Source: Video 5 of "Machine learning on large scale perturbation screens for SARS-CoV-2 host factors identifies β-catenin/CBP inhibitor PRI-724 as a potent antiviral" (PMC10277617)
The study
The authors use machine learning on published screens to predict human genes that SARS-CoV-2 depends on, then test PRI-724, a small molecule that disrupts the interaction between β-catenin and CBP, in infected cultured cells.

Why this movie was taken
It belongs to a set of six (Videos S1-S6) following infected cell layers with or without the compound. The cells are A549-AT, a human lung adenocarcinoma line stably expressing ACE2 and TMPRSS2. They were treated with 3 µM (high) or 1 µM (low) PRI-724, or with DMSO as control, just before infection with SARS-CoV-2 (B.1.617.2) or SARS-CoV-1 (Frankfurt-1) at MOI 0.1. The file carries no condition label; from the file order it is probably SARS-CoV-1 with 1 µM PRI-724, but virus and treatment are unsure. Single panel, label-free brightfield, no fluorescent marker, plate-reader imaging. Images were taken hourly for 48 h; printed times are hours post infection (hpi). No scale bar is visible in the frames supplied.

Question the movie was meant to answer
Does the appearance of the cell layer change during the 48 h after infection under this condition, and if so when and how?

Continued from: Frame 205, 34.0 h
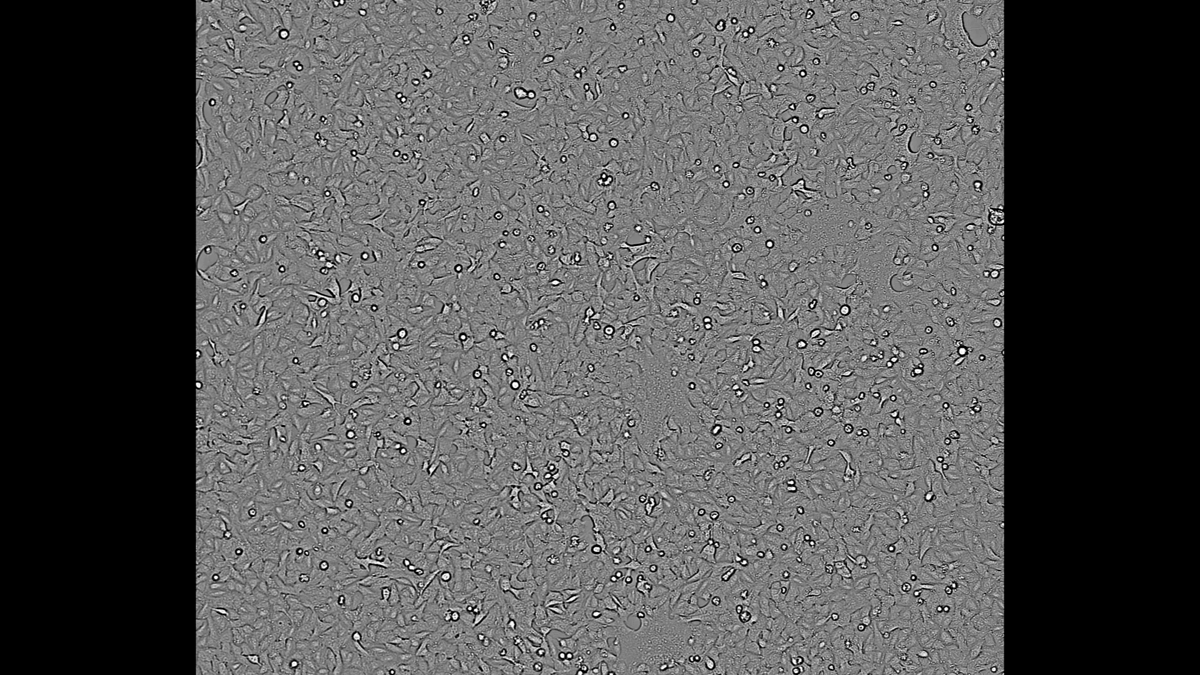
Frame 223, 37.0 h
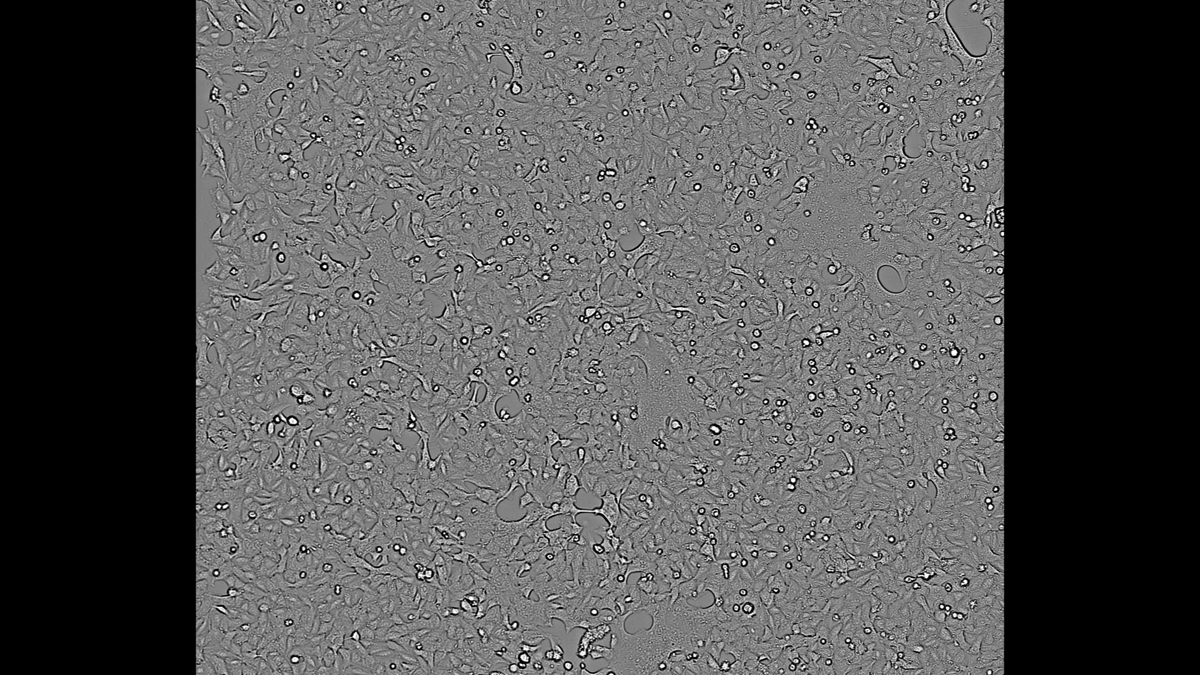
The A549-AT sheet is now tearing open at many sites, so fusion is giving way to loss of coverage. Left of and below the centre, one small gap at 35 h becomes several by 37 h, separated by thin, straight cell strands. Their rounded margins and taut bridges fit cells pulling on a layer that is losing adhesion, probably because fused cells contract on their actin-myosin cytoskeleton. Finely granular, borderless cytoplasm beside these gaps suggests new syncytia there.

The right-hand opening changes from a curved edge to an oval enclosed by granular syncytium, and the upper-right gap also enlarges. This strengthens the view that these are bare areas rather than the thin margins I allowed for at 34 h.

Near the lower-edge syncytium, a thick, refractile, lumpy mass appears between 36 and 37 h beside a gap, probably retracting or dying fused cells. The central syncytium changes little. Much of the sheet remains joined and touching pairs persist, so damage is spreading but still patchy.

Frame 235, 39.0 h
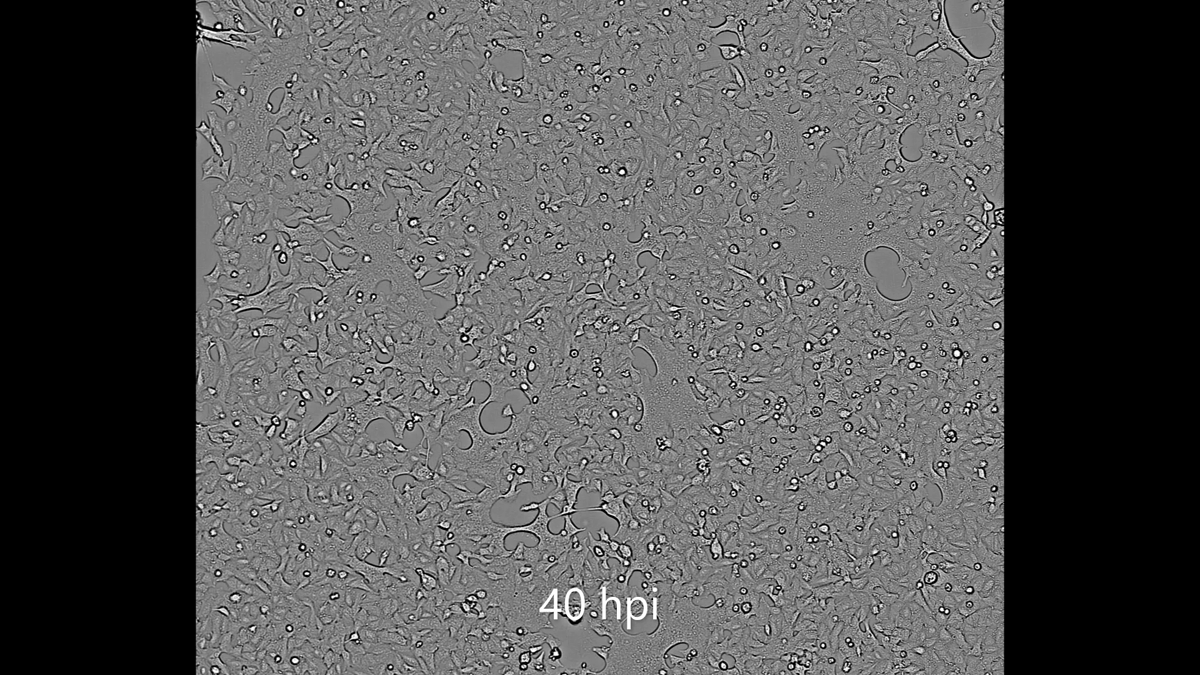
The A549-AT sheet is losing coverage faster, as its weakened areas open and pull their edges back. Left of and below the centre, gaps enlarge and new ones appear each hour, leaving a lone angular cell attached inside one opening. The strand bridging the lower gaps thins to a faint thread by 38 h, then a longer, straight one spans them at 39 h. These cell remnants are probably under tension, though I cannot tell whether it is the same strand.

The central syncytium, which changed little before, now opens along its left margin in curved clefts, and the right-hand gap becomes two-lobed. Fused cells are therefore probably contracting or losing adhesion at their edges. The lumpy mass by the lower-edge syncytium rounds up at 38 h, and by 39 h bare area has replaced it; it has detached or retracted, perhaps beneath the time label. In the upper left corner, taut processes now border a cleared area.

Much of the sheet still holds, so any PRI-724 present has not prevented late damage.

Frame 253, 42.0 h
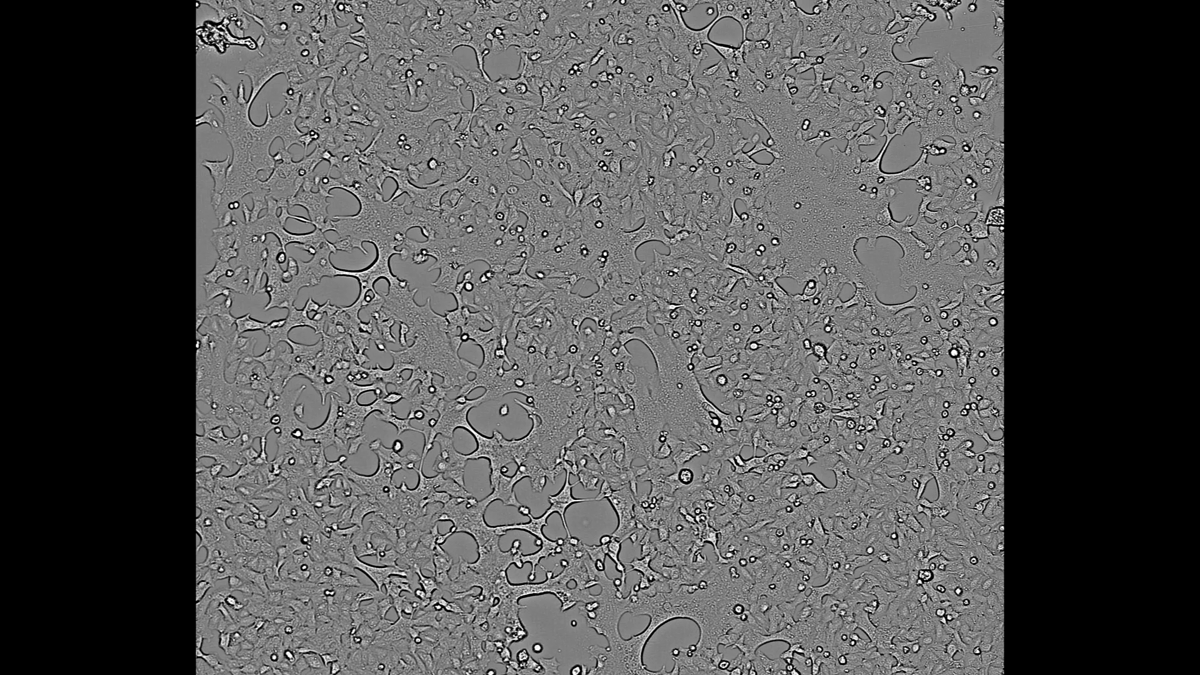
The infected sheet is now failing mechanically, as tension in its remnants pulls cells off the substrate. In the upper right corner, taut strands bordering a gap collapse into a lumpy mass by 41 h, leaving a wider bare area by 42 h. The processes in the upper left corner balled up by 40 h. This order suggests that fused cells contract, lose adhesion and then retract or detach. With the time label gone, a broad bare area lies under it, without the lumpy mass, so detachment there is likelier.

Across the left and lower centre, new gaps leave granular cytoplasm as a net of curved bridges, as expected from a contracting sheet held at few anchor points. The angular cell isolated in one opening becomes compact and oval, probably losing its grip. Nearby, a ragged mass rounds into a large granular sphere over about two hours, probably a dying syncytium, though a giant mitotic cell is possible.

The lower right stays mostly joined, so loss remains uneven.

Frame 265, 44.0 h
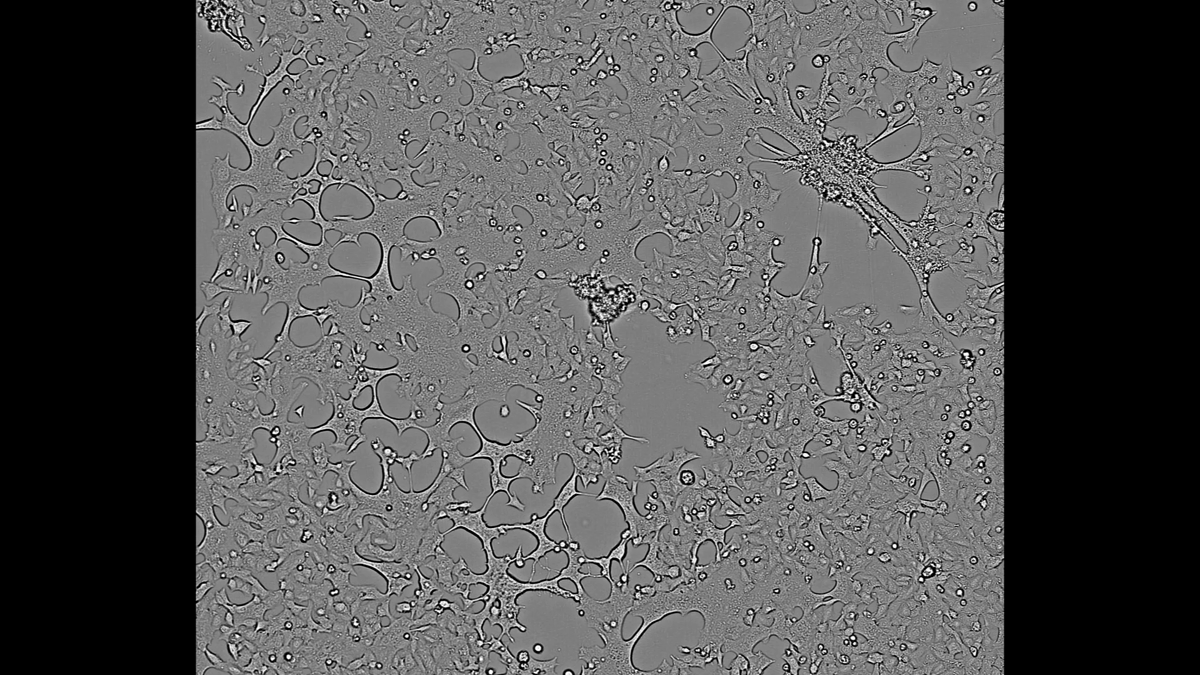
The largest syncytia are now collapsing as single contractile units, within an hour or less each. The central one is still spread at 42 h. By 43 h it has drawn into a lumpy mass at its lower end, tethered upward by taut strands, and by 44 h a compact clump sits at the opposite end of the cleared area. The lower attachments probably gave way, letting the upper tethers recoil and pull the mass across. The upper-right syncytium stays flat through 43 h, then becomes a star-shaped mass held by radiating arms.

This joined-up retraction strongly supports fusion over cell loss or thin giant cells. Actomyosin tension probably exceeded weakening adhesion, perhaps as the syncytia began to die. Angular, separate cells remain along the bare margins, so detachment mainly takes the fused territory.

On the left, gaps round up between thicker bridges, while the lower-edge syncytium remains spread. The granular sphere persists undivided, making mitosis less likely.

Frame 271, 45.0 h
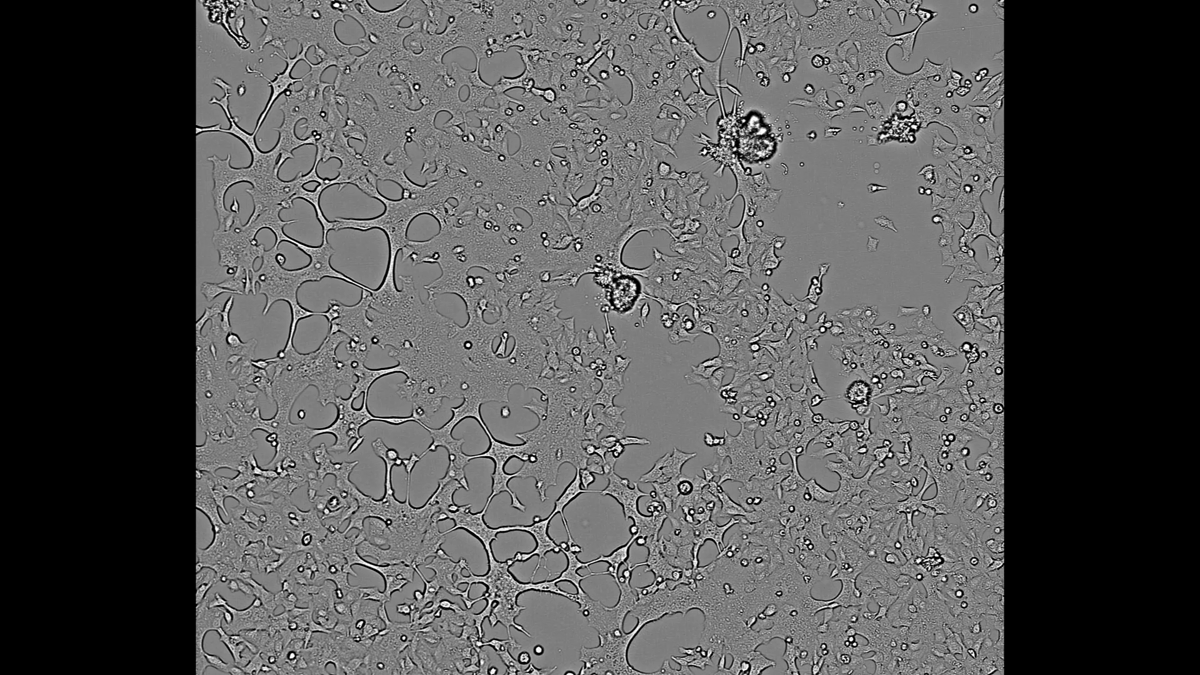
The upper-right syncytium contracts further within an hour, going from a star held by radiating arms to a dense rounded mass. By 45 h most arms have let go and the mass sits at the left side of its cleared territory, still tethered upward by a few strands, so it remains under load. A second ragged clump now lies at the opposite side, so the contracting sheet probably tore and recoiled towards two sets of anchors, though a separate syncytium could have supplied it.

The same step happens elsewhere: the central clump becomes a more compact sphere with granular remains beside it, and a smaller strand-held mass right of centre also rounds up. Once adhesions fail, cortical actomyosin probably pulls the remains into spheres, perhaps as they die.

Angular single cells remain attached within the bare area, supporting loss mainly of fused territory. The lower-left net and lower-edge syncytium change little, so collapse probably depends on each syncytium's own adhesion and age.

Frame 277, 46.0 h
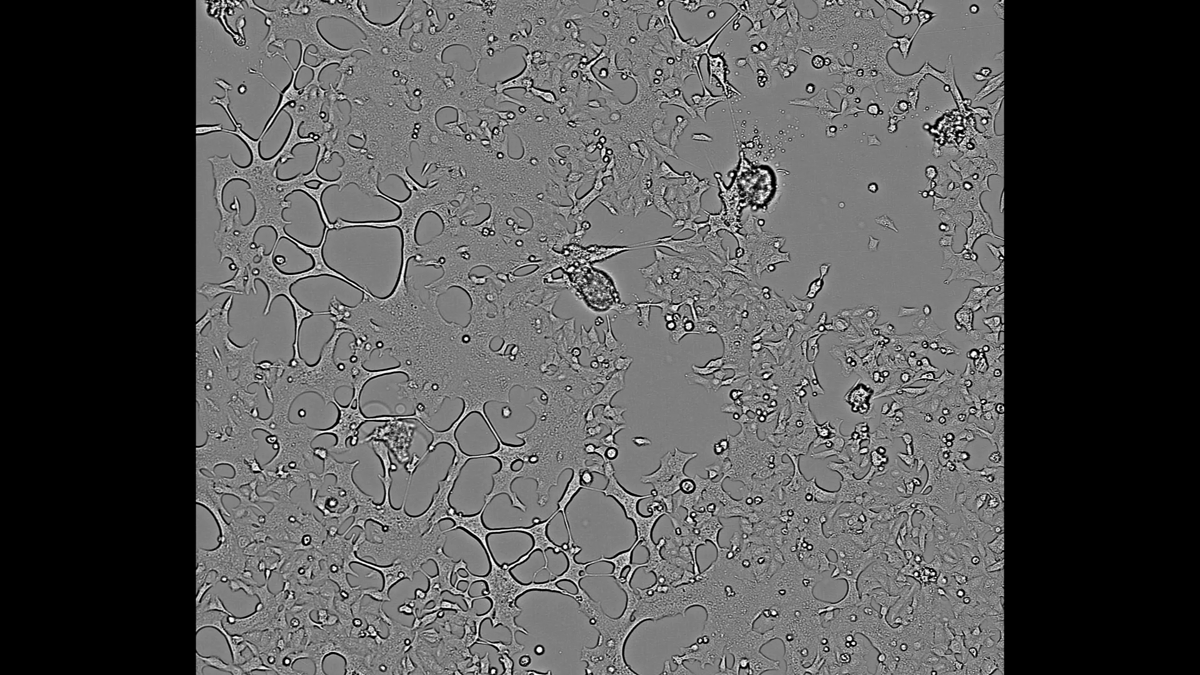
The collapsed syncytia are still mechanically loaded and move as their remaining attachments give way. The upper-right mass has lost its upward tethers and now lies closer to the centre of the field, held by granular strands below. It leaves a ragged clump where the tethers were anchored and a scatter of tiny spheres, probably shed membrane blebs or retraction fragments. Its sister clump has been pulled the other way, to the far margin, which supports a tear with recoil towards opposite anchors.

The central sphere stretches into an oval and shifts left as the neighbouring cleft opens wide, with a taut strand now spanning the gap. Part of the left net, quiet an hour ago, gathers into a triangular granular mass hung between bridges, probably the start of the same collapse.

Two angular cells in the bare area stay spread, while a third has rounded, through either mitosis or detachment. The lower-edge syncytium still holds.

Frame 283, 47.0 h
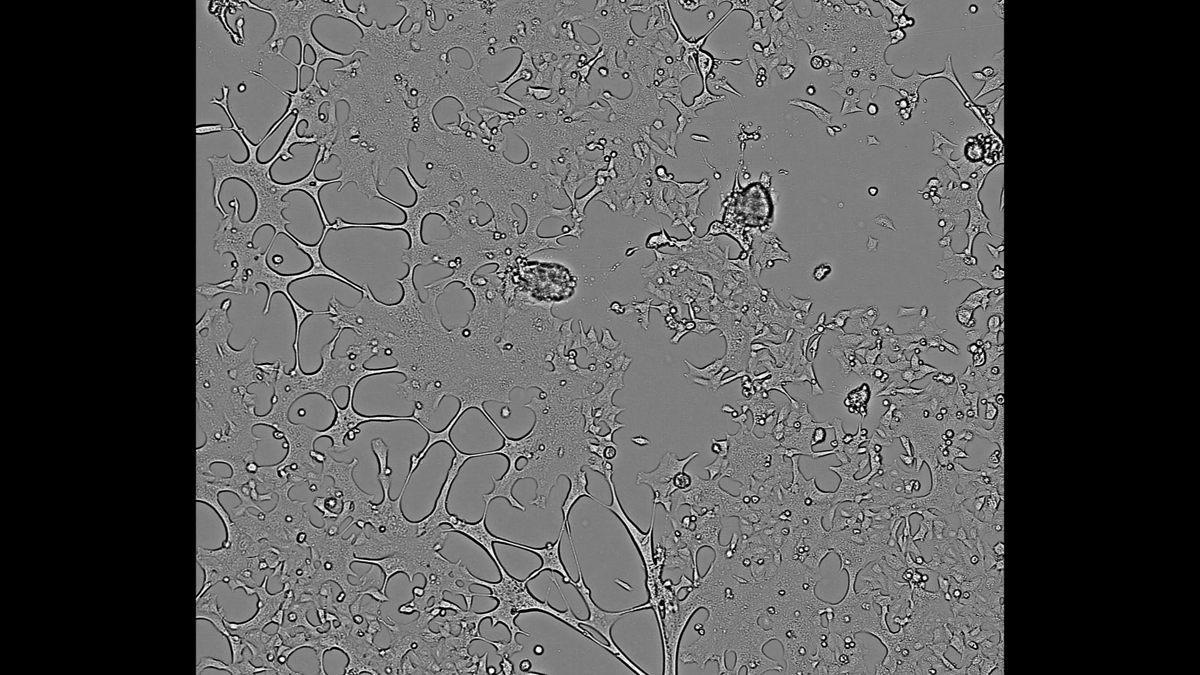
The lower-edge syncytium, which had held until now, has begun to collapse. Within an hour its rounded gaps stretch into long ovals, thin partitions disappear, and curved bridges straighten into thick cables converging below the field. The whole network is therefore being pulled toward a contracting centre probably out of view, with force passing through continuous, fused cytoplasm. Its late failure fits collapse timing set by each syncytium's own adhesion.

The strand that tethered the central mass across its cleft has snapped. The mass recoils left and turns, while the opposite stump draws into a dense clump trailing a beaded thread, as expected when a tensed membrane tube breaks up. The triangular mass in the left net is gone and its supporting bridges have rearranged, supporting the collapse I suspected at 46 h; it probably detached.

The clump at the far right margin rounds further. Separate cells still border the cleared areas, and much of the lower right stays covered, so the loss remains concentrated in fused territory.

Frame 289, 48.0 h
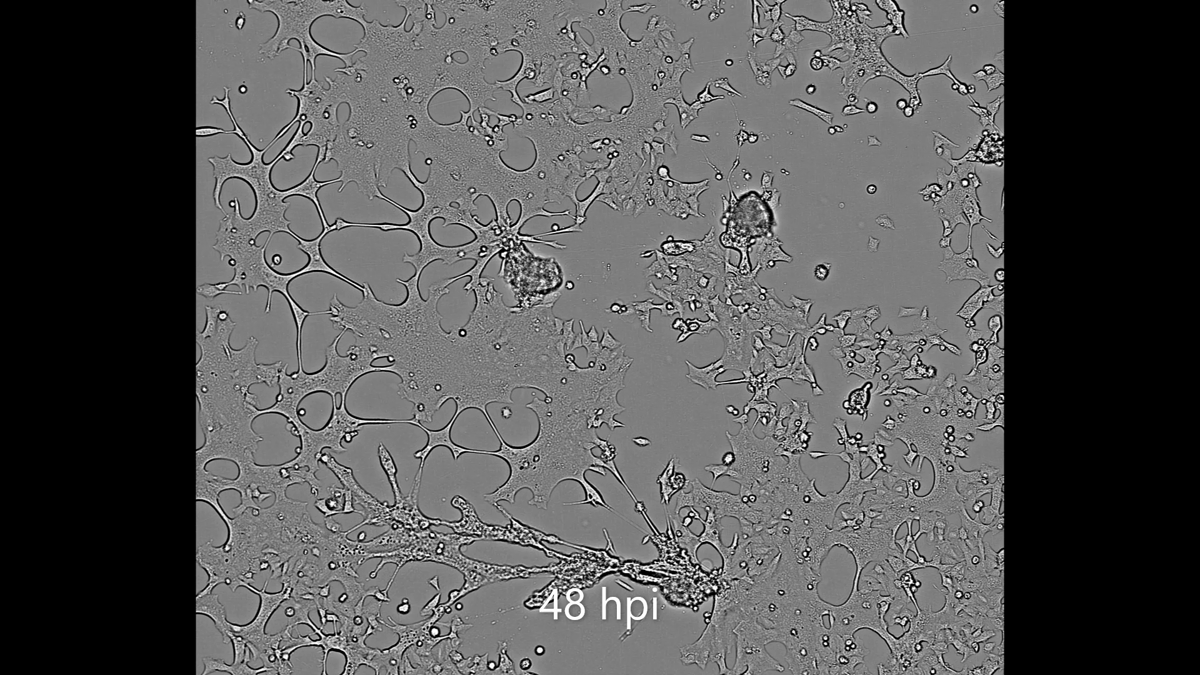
The lower-edge syncytium collapses within this last hour. Its smooth cables and rounded windows shrink into a thick, granular rope ending in a dense lump, held by taut strands from the sheet above and a broad base on the left. The cables had converged below the field; now the lump lies inside it above bare substrate, so the lower anchors probably gave way and actomyosin tension hauled the fused cytoplasm towards the remaining ones. A spindle-shaped cell in the cleared window has not moved, so force again passes through fused territory and spares unfused cells.

The central sphere gains a fan of strands as gaps open in the sheet beside it, probably the next territory being drawn in. The star-shaped bridge along the top edge also disappears.

Over 48 h, the layer stayed closed until the first probable fusion at about 26–29 h, although non-respreading round cells had already begun to accumulate; it then fused, tore and collapsed, leaving roughly a fifth of the field bare. Much of the lower right is still covered, but from this movie alone I cannot say whether PRI-724 delayed the loss.

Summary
A549-AT cells carry ACE2, which spike binds, and TMPRSS2, which activates spike, so infected cells can both make virus and fuse with their neighbours. Through about 25 h the sheet stayed closed. Cells rounded, divided into touching pairs and mostly respread, but a minority stayed round in place, and this minority more than tripled between about 9 and 33 h while the turnover of dividing cells stayed roughly level. From about 26 h at the lower edge, and by 28–31 h near the centre and upper right, patches lost their cell outlines and became finely granular, probably syncytia growing by taking in adjacent cells. Smooth-edged openings appeared from 32–34 h, and from 37 h many gaps spread between taut bridges. From 39–42 h some remnants balled up or detached. Between 42 and 48 h the central, upper-right and lower-edge syncytia collapsed in turn into dense masses, probably because actomyosin tension exceeded weakening adhesion. At 48 h about a fifth of the field is bare, and much of the left-hand cover is itself borderless and perforated. Joined cells persist mainly at the lower right.

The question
The layer's appearance clearly changes, so the movie answers the descriptive question well. Onset is about 26–29 h (first granular, borderless patches), tearing follows from 32–37 h, and collapse comes mainly after 42 h.

This movie alone cannot say whether PRI-724 delayed the loss, but its unlabelled companions are suggestive. If file order follows virus and dose, Video 6 is the same virus without drug and Video 4 the higher dose. In Video 6, outlines fade by about 18–19 h, openings appear by 22 h and most of the sheet is gone by 28 h; in Video 4 the sheet stays closed for 48 h. This movie lies between them, with fusion about 8–10 h later than in Video 6, as a dose-dependent delay would predict. The labels are inferred and each condition is one field, so replicates with known conditions are needed. Fusion and infection are inferred from shape alone.

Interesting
1. Syncytia retract as units while separate cells beside them stay spread, as at 44 and 48 h. Fusion may join contractile cortices, so that one failed adhesion releases a whole territory. I am fairly confident of the joint retraction, less so of its cause. Membrane and actin labels, blebbistatin and laser cutting of strands would test it.

2. Small round cells that stay in place accumulate here before and during fusion. At 18 h, while every sheet is still largely joined, about 32 stay round for three more hours here, 54 in Video 4 and 11 in Video 6; in Video 4 they exceed 200 late on although its sheet never opens. Viral damage therefore does not explain them well, and a dose-related drug effect on division or survival fits better. PRI-724 has been reported to disturb the cell cycle of lung adenocarcinoma cells with or without infection, and it lowers survivin and induces apoptosis in melanoma cells (PMC12609419). The accumulation is clear, its cause only probable. Compare drug-only and mock wells, with phospho-histone H3, a death dye and viral nucleocapsid staining.

3. Single cells survive inside cleared territory. They may be uninfected, low in ACE2 or TMPRSS2, or infected but unfused; chance is also possible. Their persistence is clear, but its cause is a guess. Stain them for spike, nucleocapsid and both receptor proteins.

